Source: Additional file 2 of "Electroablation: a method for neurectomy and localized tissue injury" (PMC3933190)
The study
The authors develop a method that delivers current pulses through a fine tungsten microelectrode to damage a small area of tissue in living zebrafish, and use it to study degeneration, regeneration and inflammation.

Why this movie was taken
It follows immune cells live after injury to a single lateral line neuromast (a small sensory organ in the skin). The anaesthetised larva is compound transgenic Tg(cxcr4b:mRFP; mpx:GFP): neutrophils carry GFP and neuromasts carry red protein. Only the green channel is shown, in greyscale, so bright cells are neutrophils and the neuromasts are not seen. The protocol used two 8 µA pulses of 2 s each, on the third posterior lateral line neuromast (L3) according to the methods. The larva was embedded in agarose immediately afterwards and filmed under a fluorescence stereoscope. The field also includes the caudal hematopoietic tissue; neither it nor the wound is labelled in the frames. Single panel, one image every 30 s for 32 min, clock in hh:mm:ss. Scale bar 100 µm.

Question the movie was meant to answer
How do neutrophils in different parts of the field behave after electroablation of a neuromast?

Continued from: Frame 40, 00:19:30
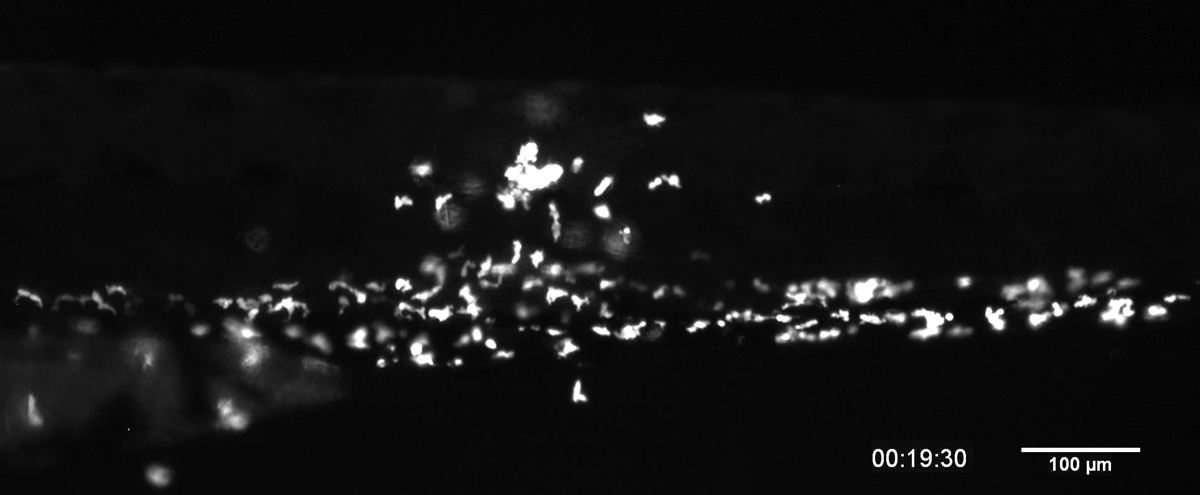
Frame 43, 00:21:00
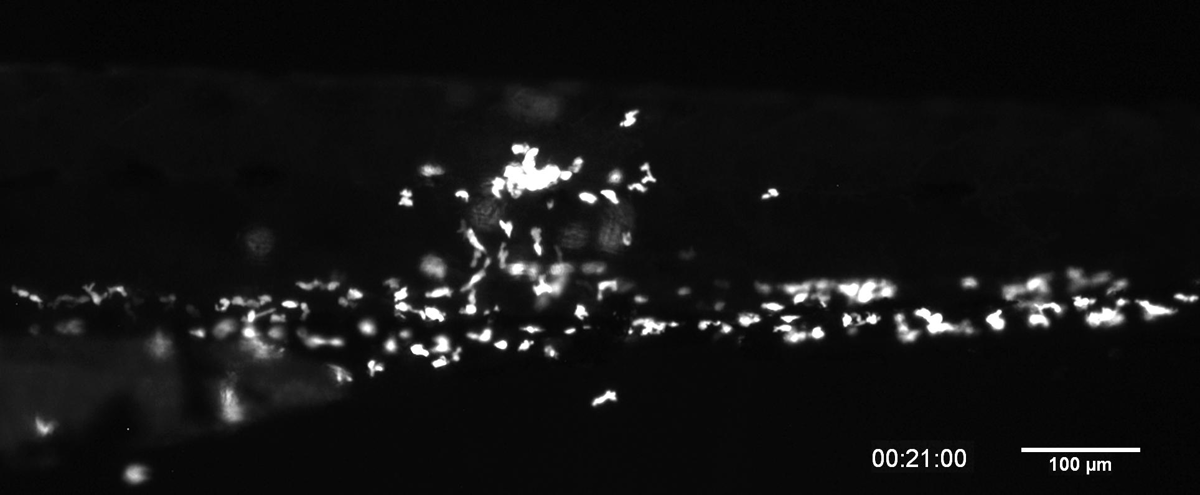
Neutrophil supply from the hematopoietic tissue continues, now with a new file on the anterior side of the presumed L3 wound. Several elongated cells stretch end to end from the band's dorsal edge, the leader bearing dorsally and anteriorly rather than straight at the wound. They may share a tissue path or follow one another. Closer in, one cell climbs about 20 µm at 14 µm/min, and its neighbour hesitates before rising.

The cluster elongates along the body axis, and its caudal edge again reaches the small neighbour, so this contact is intermittent. The thin climber stops about 15–20 µm short and shrinks to a dim spot, probably leaving focus, so I cannot count it as an arrival. The climber that curved tailward keeps approaching, but slows to about 10 µm/min.

On the caudal side, the dorsal cell crawls headward at about 14 µm/min and its neighbour at roughly 10. The farthest isolated cell does not follow, the ventral wanderer turns tailward, and the caudal reserve stays packed, so recruitment remains graded by distance.

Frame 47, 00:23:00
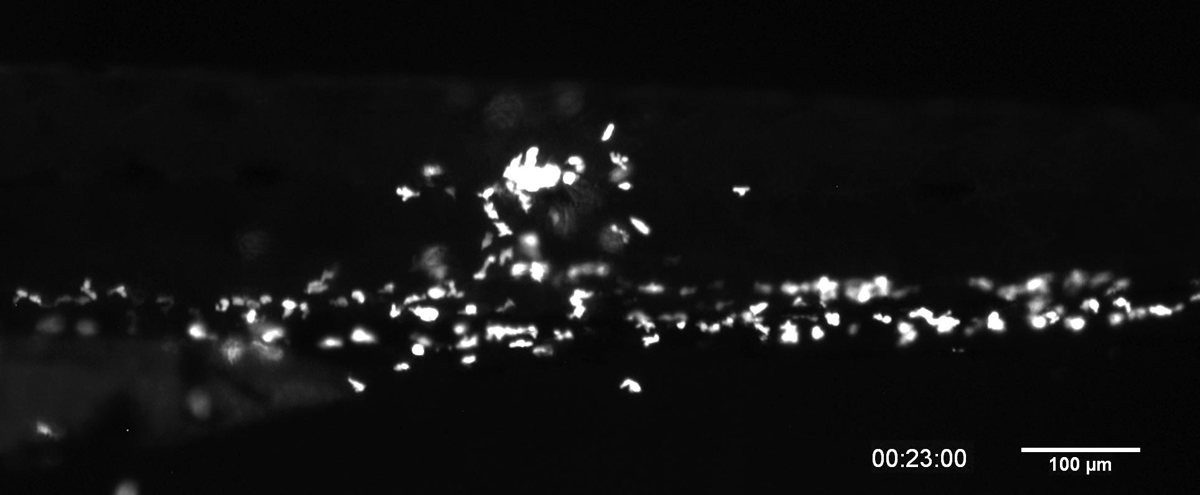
Neutrophils keep feeding the presumed L3 wound, and the new anterior file now steers into it. Its leading cell, which had been bearing away, turns tailward and meets another climber. Together with the cell that curved in earlier, still moving at about 11 µm/min, they form a chain reaching the cluster's anterior-ventral edge. A second climber rises steadily at about 18 µm/min and touches the ventral margin, while a defocused, probably deeper cell follows at roughly 20 µm/min.

Two caudal neighbours make opposite choices: one crawls headward at about 20 µm/min and merges within a minute, the other turns caudally and ventrally and leaves at about 17 µm/min. Individual state or competing local cues, not position alone, probably decide the response. The cluster draws its anterior lobe back in, compacting again.

The farthest isolated caudal cell, which I said was not following, now runs about 25 µm headward, a possible delayed long-range response. The ventral wanderer keeps going tailward, and the far caudal reserve stays packed.

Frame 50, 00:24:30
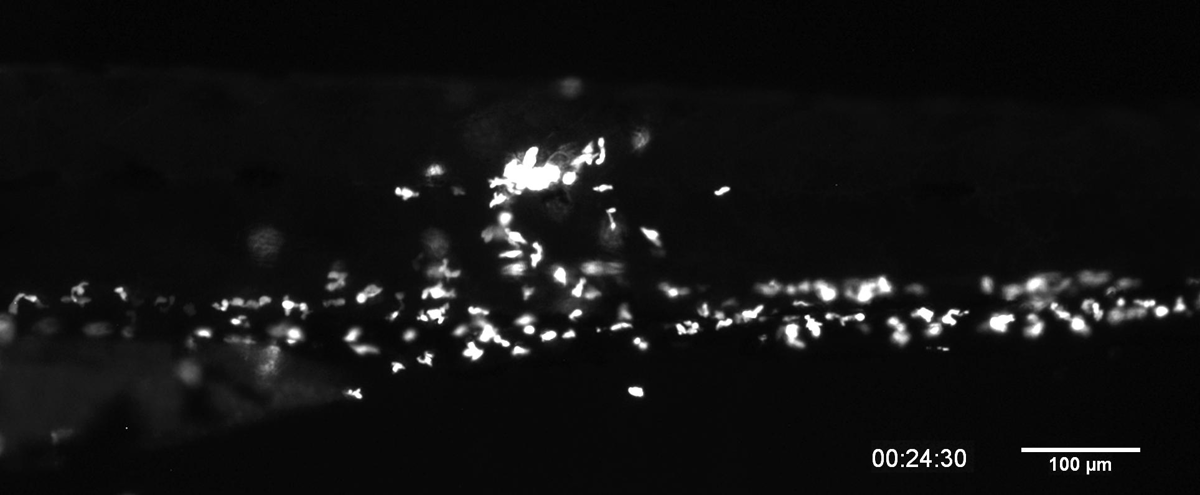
Neutrophils caudal and dorsal to the presumed L3 wound now join the cluster as a connected chain. One crawls headward at about 14 µm/min and a dorsal cell descends at roughly 11, while the small caudal neighbour, long stalled, stretches dorsally to meet them. Contacts or signals between neutrophils could organise such a bridge, but converging on one attractant could also produce it. A smaller rod below them moves headward at about 12 µm/min.

On the anterior-ventral side, the leading cell of the chain merges with the cluster and others close up behind it. A defocused, probably deeper cell comes into focus among them. At the band's dorsal edge, a tight group separates and one member climbs toward the wound at about 15 µm/min, so supply continues.

Traffic still runs both ways: the departing caudal cell slows to about 7 µm/min, and a defocused cell heads dorsally and caudally at around 22. The farthest isolated cell keeps coming headward at about 11 µm/min, strengthening the case for a delayed long-range response. The far caudal reserve stays packed.

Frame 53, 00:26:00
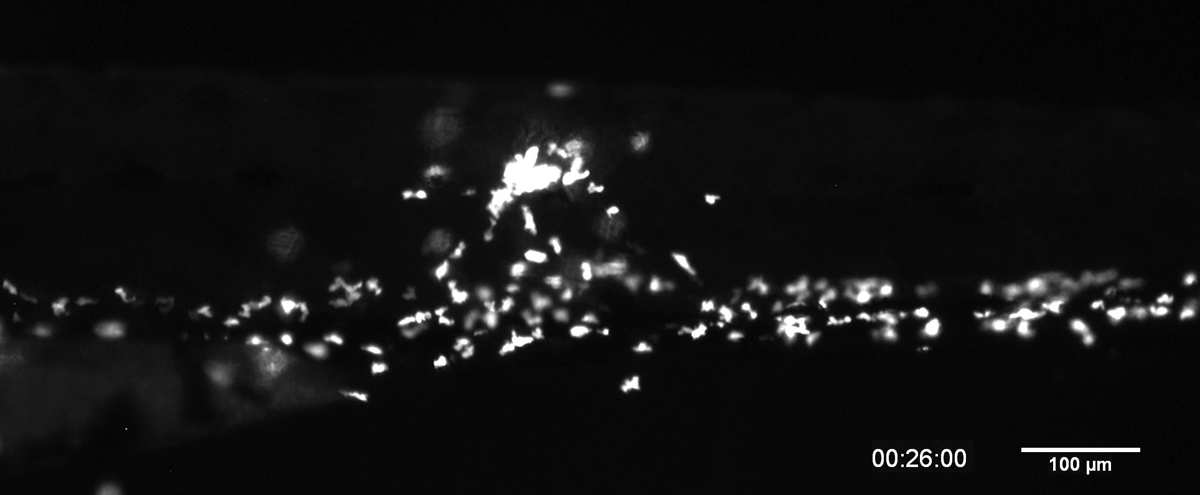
Neutrophil supply to the presumed L3 wound widens at its source while earlier arrivals pack in. The anterior-ventral chain draws up into a strand fused with the cluster, a thin tail trailing. Two elongated cells climb behind it at about 17–18 µm/min, the leader ending some 15 µm from the ventral margin; a third slides tailward without rising, so steering is imperfect. Beneath them, more defocused, rounded cells now fill the dorsal hematopoietic tissue, probably deeper neutrophils being mobilised, although reshuffling in depth could look similar.

The caudal bridge breaks up, so it was another transient contact: one member descends at about 17 µm/min to join the small caudal neighbour, while others stay dorsal. The rod below them stalls and forks. The departing caudal cell resumes its retreat at 20–23 µm/min, now near the band, so its slowing was a pause rather than recall. The farthest isolated cell slows to about 7 µm/min headward, and the far caudal reserve stays packed.

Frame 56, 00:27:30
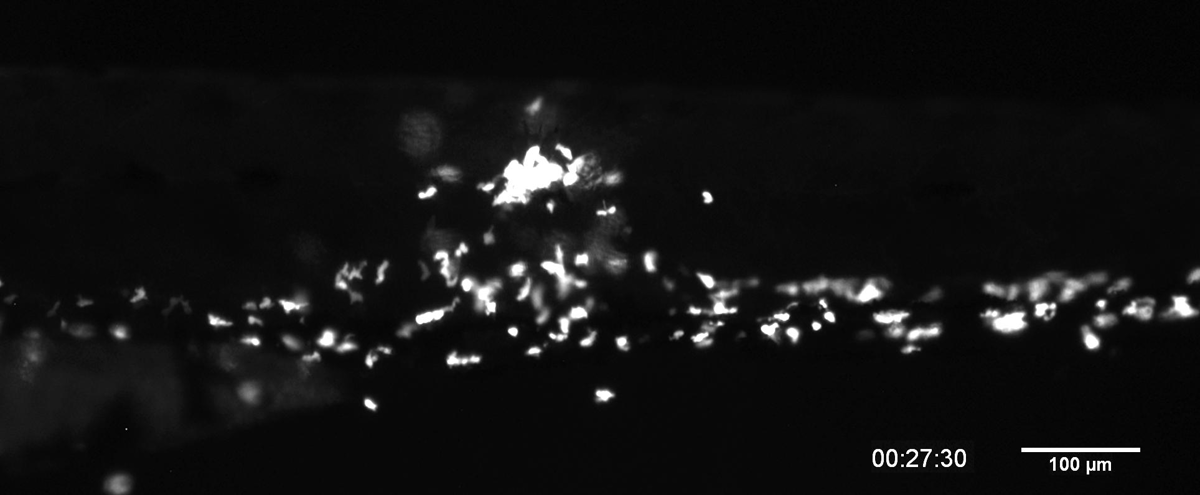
The neutrophils that massed in the hematopoietic tissue below the presumed L3 wound are now lengthening and rising, which favours genuine mobilisation over reshuffling in depth. Several become elongated and some sharpen, including one that climbs until it overlaps the tailward-sliding cell. Slightly caudally, another rises at about 13 µm/min.

Of the two climbers nearest the wound, the leader merges with the cluster's ventral margin. The follower climbs at about 20 µm/min, then slows and rounds up just short. The anterior-ventral strand draws in, leaving its trailing cell behind. Caudally, the gap to the core closes again as cells of the former bridge crowd against the cluster's dorsal-caudal edge and one merges with it. A defocused dorsal-caudal cell runs headward and ventrally at about 25 µm/min to that side, while one near the dorsal midline turns toward the wound, so attraction acts from above too.

The retreating cell reaches the band's edge, an apparent return to the reserve. The ventral wanderer has reversed and crawls headward at about 17 µm/min. The farthest isolated cell nearly stops, weakening the case for sustained long-range guidance, and the far caudal reserve stays packed.

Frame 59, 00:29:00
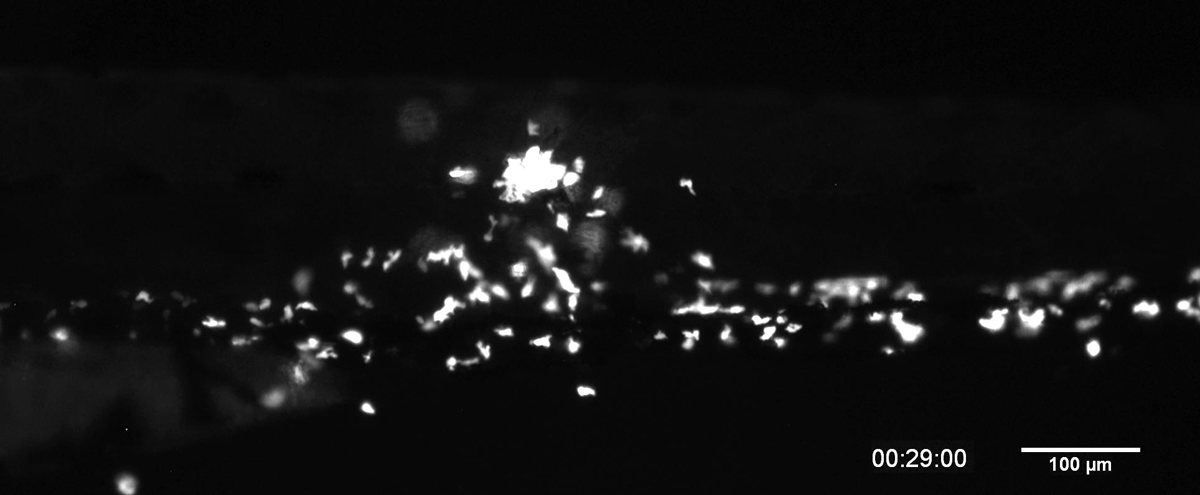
Neutrophils below the presumed L3 wound now realign into a climbing column, so the mobilised local pool is being converted into directed traffic. A thin cell climbs at roughly 25–35 µm/min, then dims just short of the cluster's ventral margin, so its arrival is uncertain. Behind it, another speeds up from about 14 to 30 µm/min, and elongated cells line up below. A shared tissue route or a steeper attractant gradient near the wound could explain this. The follower that had rounded up there disappears, either merged or out of focus.

Anteriorly, a small neutrophil touches the cluster's edge, while cells near the band link into a chain that advances little. Caudally, one climber rises at about 13 µm/min and branches. The retreating cell pauses at the band's dorsal edge, turns round and crawls back headward and dorsally at about 20 µm/min. It did not rejoin the reserve, so its retreat looks more like wandering, or renewed response to the wound, than settled homing. The farthest isolated cell resumes crawling headward and dorsally at about 12 µm/min, so its near-stop was a pause, and long-range guidance remains possible. The ventral wanderer keeps moving headward, more slowly, without rising. The cluster stays compact and the far caudal reserve packed.

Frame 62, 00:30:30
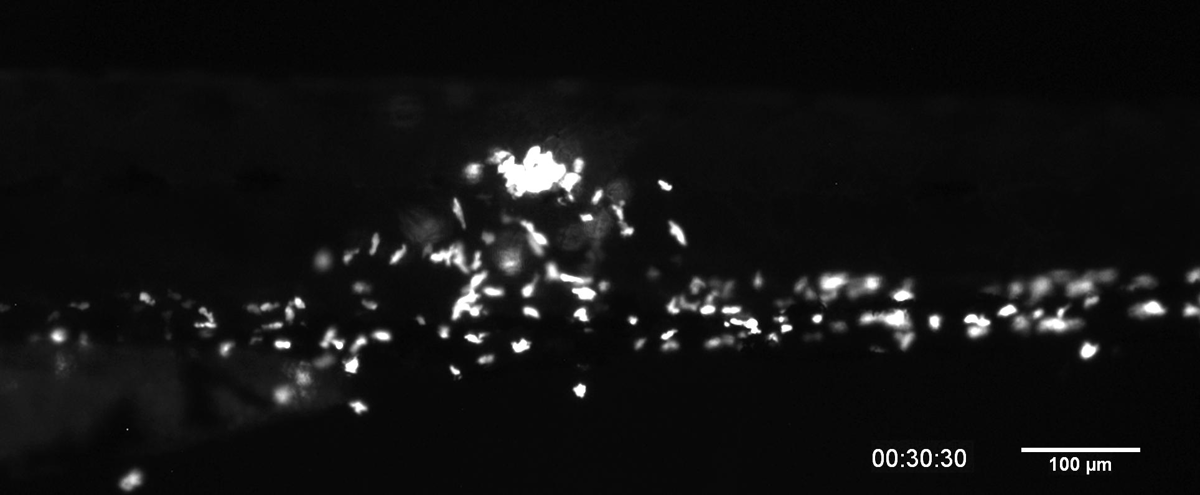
Neutrophils still converge on the presumed L3 wound, but the column below it loses order instead of delivering its cells together. Its front pair edges dorsally, while the cell behind, which had been sliding tailward rather than rising, turns to lie along the body axis. Another nearby blurs, probably changing depth. So my picture of directed column traffic holds only for some members, perhaps because tissue obstacles or competing cues interrupt climbing.

From above, a neutrophil descends at up to about 38 µm/min, then slows as it slides along the cluster's dorsal-anterior edge, consistent with capture there. The climber that had sped up below slows, stalls just short of the ventral margin and thins until it is lost there, so its arrival is likely but unproven. The anterior chain releases a spindle-shaped climber at roughly 25 µm/min. Caudally, the branched climber now looks like two cells moving dorsally and headward, and the cell that turned back at the band follows, averaging about 20 µm/min.

The farthest isolated cell sustains about 12 µm/min headward, strengthening the case for long-range guidance. The ventral wanderer barely moves, and the far caudal reserve stays packed.

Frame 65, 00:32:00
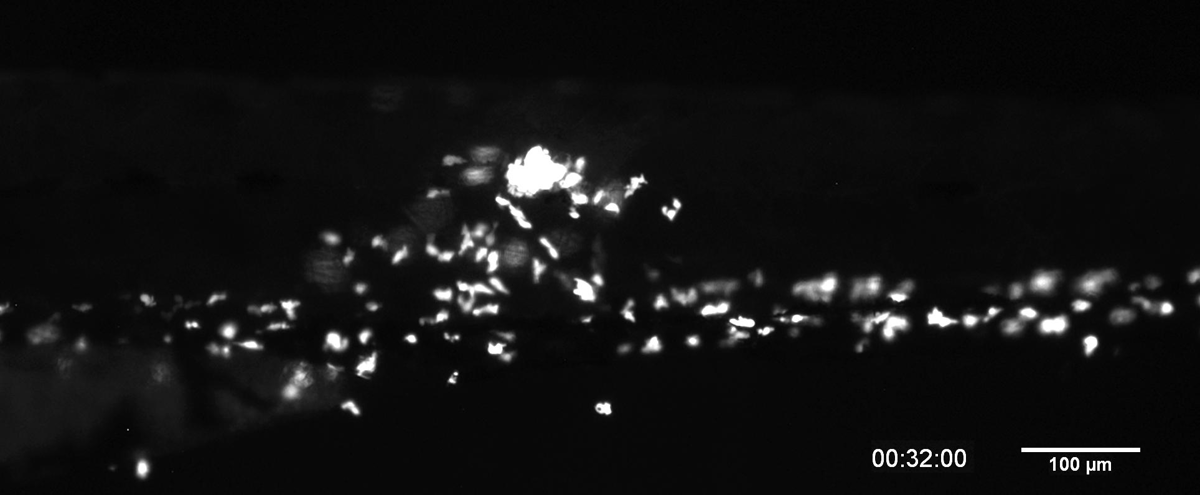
Neutrophils are still arriving at the presumed L3 wound as the movie ends, and the disrupted column partly recovers. Its leading pair advances at about 19 µm/min to within roughly 10–15 µm of the cluster. A forked cell behind straightens and climbs at 13 µm/min, while the cell lying along the body axis meets one below. The anterior chain disperses into separate cells, but its spindle-shaped climber veers anteriorly and dims.

The core compacts. However, a thin cell, probably the one I thought captured dorsally, leaves anteriorly at about 25 µm/min, so that contact was transient.

Caudally, the farthest isolated cell crawls headward at 14 µm/min and touches a neighbour, while the cell that turned back at the band rises, slows and branches. The ventral wanderer heads away again, and the far caudal reserve stays packed. Overall, neutrophil behaviour depends on location: strong convergence nearby, variable responses at intermediate range and little mobilisation far away, consistent with a local attractant, though none was measured here.

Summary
Neutrophils, carrying GFP, are stored in the caudal hematopoietic tissue and patrol nearby tissue. Injury cues known from other work, such as hydrogen peroxide and chemokines, can polarise them and draw them to wounds. At 00:00 about four already sat on the flank at the presumed L3 wound. By 02:30–04:00 neighbours were crawling towards it, and the first clear arrivals came at about 06:30–07:30. From 09:00 cells streamed out of the hematopoietic tissue beneath, with a caudal file joining by 13:00.

Arrivals outnumbered departures, so by 15:00–16:30 a dense mass had formed. It branched at 18:00 as newcomers docked, packed together at 19:30, made transient contacts with neighbours through 24:30 and was large and compact at 32:00. The area of bright cells within 50 µm of the wound grew about ninefold over the movie, although overlap and glare make this a poor cell count. Cells typically crawled at 10–25 µm/min, some faster. A second local wave rose after 26:00, though some of its cells stalled or turned. The far caudal reserve remained a band throughout.

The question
Neutrophil behaviour depended on position. Cells on the flank and in the hematopoietic tissue beneath and just anterior to L3 mostly migrated towards the wound and accumulated (09:00, 18:00, 32:00); bright-cell area in the tissue 40–140 µm anterior to it fell by more than half. Cells at intermediate distance were mixed: some converged, one held its place beside the cluster from 04:30 to the end, and one left, then turned back (23:00–29:00). One isolated caudal cell approached late, intermittently (23:00–32:00). Most far caudal cells only changed shape or shifted locally, and bright area there fell by only about 15%, which fading or defocus could explain.

The movie answers the behavioural question clearly near the wound, but only partly elsewhere. Defocus and crowding hide identities and depth, the wound is unlabelled, and recruitment had probably begun before filming. Without an uninjured or sham control, injury cannot be separated firmly from basal patrolling or handling, and no attractant is identified.

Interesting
1. The cluster goes from compact to branched and back (16:30, 18:00, 19:30). Most lobes lie where new cells attach, so this probably shows docking and packing rather than the cluster pushing out. In other zebrafish wounds, clustering neutrophils make LTB4 that drives accumulation (PMC7372224); such a relay is speculative here. Test: confocal tracking in larvae lacking LTB4 synthesis or its receptor.

2. A caudal neutrophil leaves the wound's vicinity while its neighbour joins (23:00), reaches the band's edge (27:30), then turns round within a minute and crawls back headward and dorsally (29:00–32:00). I am fairly confident it is one cell, so this is not a return to the reserve, and I never saw it inside the cluster, so it is not evidence of reverse migration. It could mean fluctuating responsiveness or competing wound and retention cues. Test: photoconvert individual cells and track them, with a Cxcr2 or Cxcr4 block.

3. Mobilisation is concentrated beneath and just anterior to L3, while the caudal reserve stays packed. Attractant range, or regional differences in retention or exit routes, could explain this. I am fairly confident of the pattern, not of its cause. Test: ablate a more caudal neuromast, with sham controls, and see whether the mobilised zone moves with it.

